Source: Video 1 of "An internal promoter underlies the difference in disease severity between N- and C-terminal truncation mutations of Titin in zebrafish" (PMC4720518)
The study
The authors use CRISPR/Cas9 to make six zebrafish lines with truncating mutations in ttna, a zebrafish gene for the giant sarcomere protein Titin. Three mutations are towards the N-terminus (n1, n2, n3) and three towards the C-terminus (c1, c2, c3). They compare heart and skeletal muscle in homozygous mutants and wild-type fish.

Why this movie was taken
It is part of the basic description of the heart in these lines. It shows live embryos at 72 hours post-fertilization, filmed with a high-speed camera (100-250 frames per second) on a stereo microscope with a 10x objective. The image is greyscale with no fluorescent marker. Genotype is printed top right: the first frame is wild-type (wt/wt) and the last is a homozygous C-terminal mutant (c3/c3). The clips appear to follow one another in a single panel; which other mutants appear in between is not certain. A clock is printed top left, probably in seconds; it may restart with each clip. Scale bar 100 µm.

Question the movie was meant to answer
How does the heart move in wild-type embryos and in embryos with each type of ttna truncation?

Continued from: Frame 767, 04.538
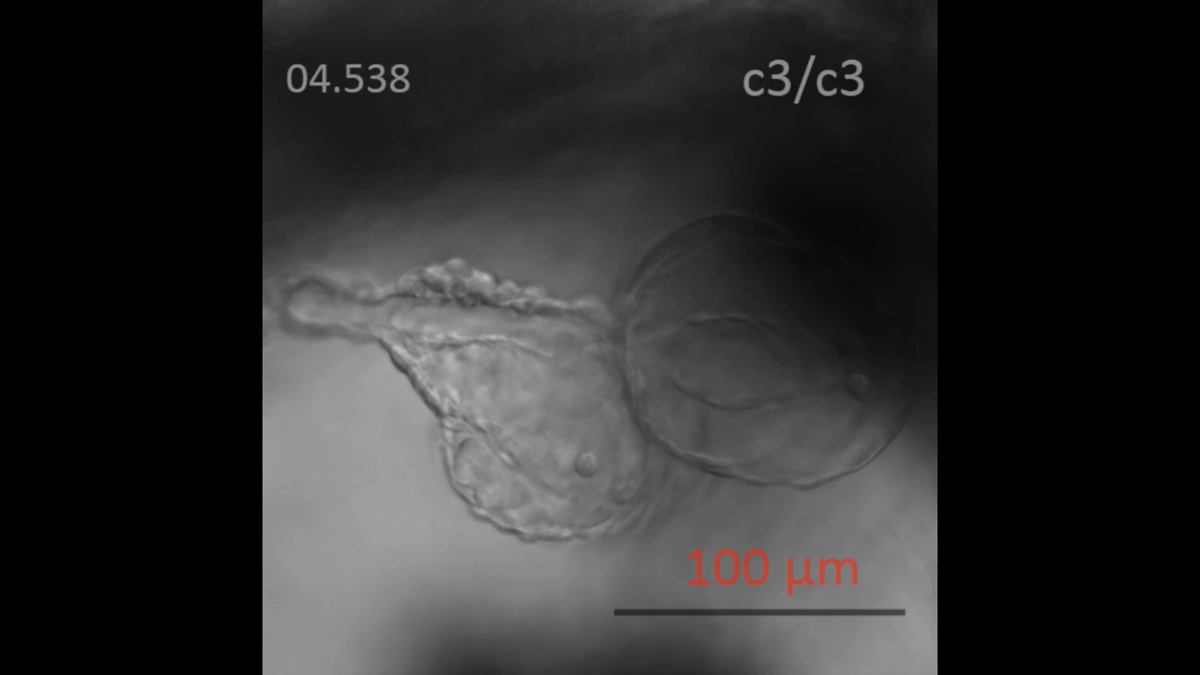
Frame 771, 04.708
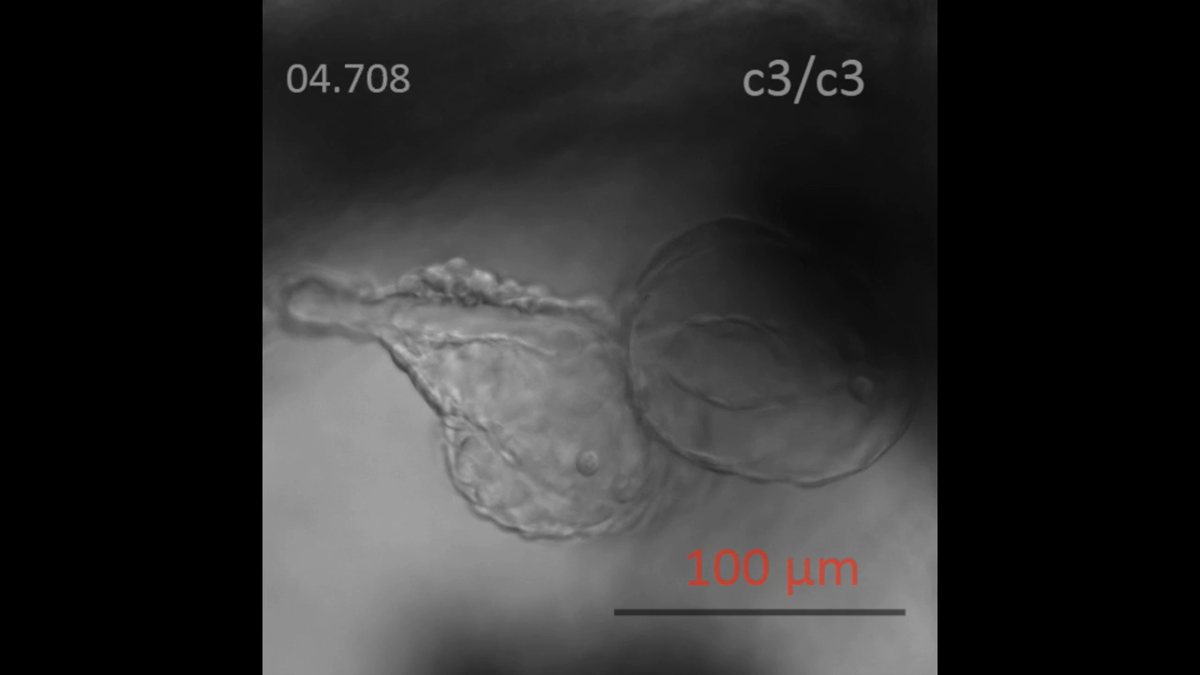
The c3/c3 atrium contracts slightly once more while the ventricle still ejects nothing. Within 0.17 s, the wall nearest the ventricle, the dome and the lower wall all draw in by about 1 µm, and the single atrial cell shifts about 1.5 µm away from the canal, toward the inflow end. The same inward movement occurred at 4.2 s and earlier in the clip, so this is another beat of a repeating rhythm. Walls converging from several sides fit atrial shortening better than a simple pull from the inflow end.

The outflow end of the ventricle holds still. Its free wall, round cell and inner fold follow the atrium by only about 0.5–1 µm, more like passive tugging through the canal than ventricular shortening. This last mutant therefore joins the common pattern of a residual rhythm without an effective ventricular beat. Perhaps atrial sarcomeres tolerate defective Titin better, or the impulse fails to reach the ventricle; this movie cannot distinguish these.

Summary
A 72-hour zebrafish heart pumps when cardiomyocytes of the atrium and then the ventricle shorten, presumably relying on Titin to assemble and centre thick filaments and resist overstretch. The wild-type heart fills most of its pericardial sac and beats strongly, about 1.9 times a second: a convex chamber border bulges at 0.8, 2.9 and 3.4 s as the neighbouring compartment empties, and grainy blood refills that compartment a quarter of a second later, most likely atrium and ventricle filling in turn.

All six mutant hearts sit in clear pericardial fluid, are underfilled and drive no visible circulation, yet none is truly at rest. Each makes small, repeated strokes through its whole 4–5 s clip. In n1 only the inflow and atrium twitch, by about 1.5 µm. In n2 the atrium rocks as a whole and the ventricle stretches by about 1% as it approaches. In n3 the atrial wall bulges by about 4 µm while the ventricle swings with it. In c1 the ventricle is tilted and slightly shortened by each stroke. In c2 the ventricular wall moves about 0.15 s after the canal. In c3 the atrial walls draw inward together and the ventricle trails passively. Cells inside the chambers slide to and fro but are never ejected.

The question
The movie answers the main part. The wild-type heart beats with large wall movements and alternating filling (0–4.3 s), whereas every mutant, N- or C-terminal, shows only movements of about 1–5 µm and ventricular area changes near 1% or less (n1, 0–4.60 s; n2, 0–4.56 s; n3, 0–4.52 s; c1, 0–4.62 s; c2, 0–4.55 s; c3, 0–4.71 s). Neither class is consistently better. The residual rhythm runs at about two strokes a second in c2 and c3, similar to wild type; in n1, n2, n3 and c1 it is about 1.6–1.8 a second, or about 3–4 if beats fall between the moments shown, which are 0.2 s apart. Loss of force is therefore the more obvious defect than loss of rhythm, as in other ttn.2 truncation lines, where both chambers contracted poorly at normal heart rates (PMC12854356). One embryo per genotype is shown, small differences in strength could be missed, and sarcomeres, Titin protein and conduction are not visible, so the cause stays open.

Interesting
1. The presumed endocardium lies roughly 10–45 µm inside the outer atrial wall in n2, n3 and all three C-terminal mutants, and probably n1. Swollen cardiac jelly or low filling pressure could explain this. I am fairly sure of the gap, less of its contents. An endothelial reporter with a hyaluronan sensor would test it; stopping wild-type contraction would show whether lost flow suffices.

2. The ventricles are not all passive in the same way. The n1 ventricle is almost still and the c3 one follows its atrium in step, but the c2 one moves later than its atrium and the c1 one shortens slightly. These could be delayed filling and compression by the atrium, or feeble ventricular beats after intact conduction. Confidence is good for the motion, low for the cause. Calcium or voltage imaging with sarcomere staining in both chambers, filmed at full camera speed, would separate these.

3. Small rounded cells crowd one side of the c3 ventricle and stay attached. They could be loosening cardiomyocytes or epicardial precursors. In other work, precursor clusters form without a heartbeat but fail to move onto the heart (PMC4048602), so an epicardial identity would imply that this weak rhythm suffices. I am confident they are attached, unsure of their identity. Myocardial and tcf21 reporters would identify them, and more embryos would show whether they recur.

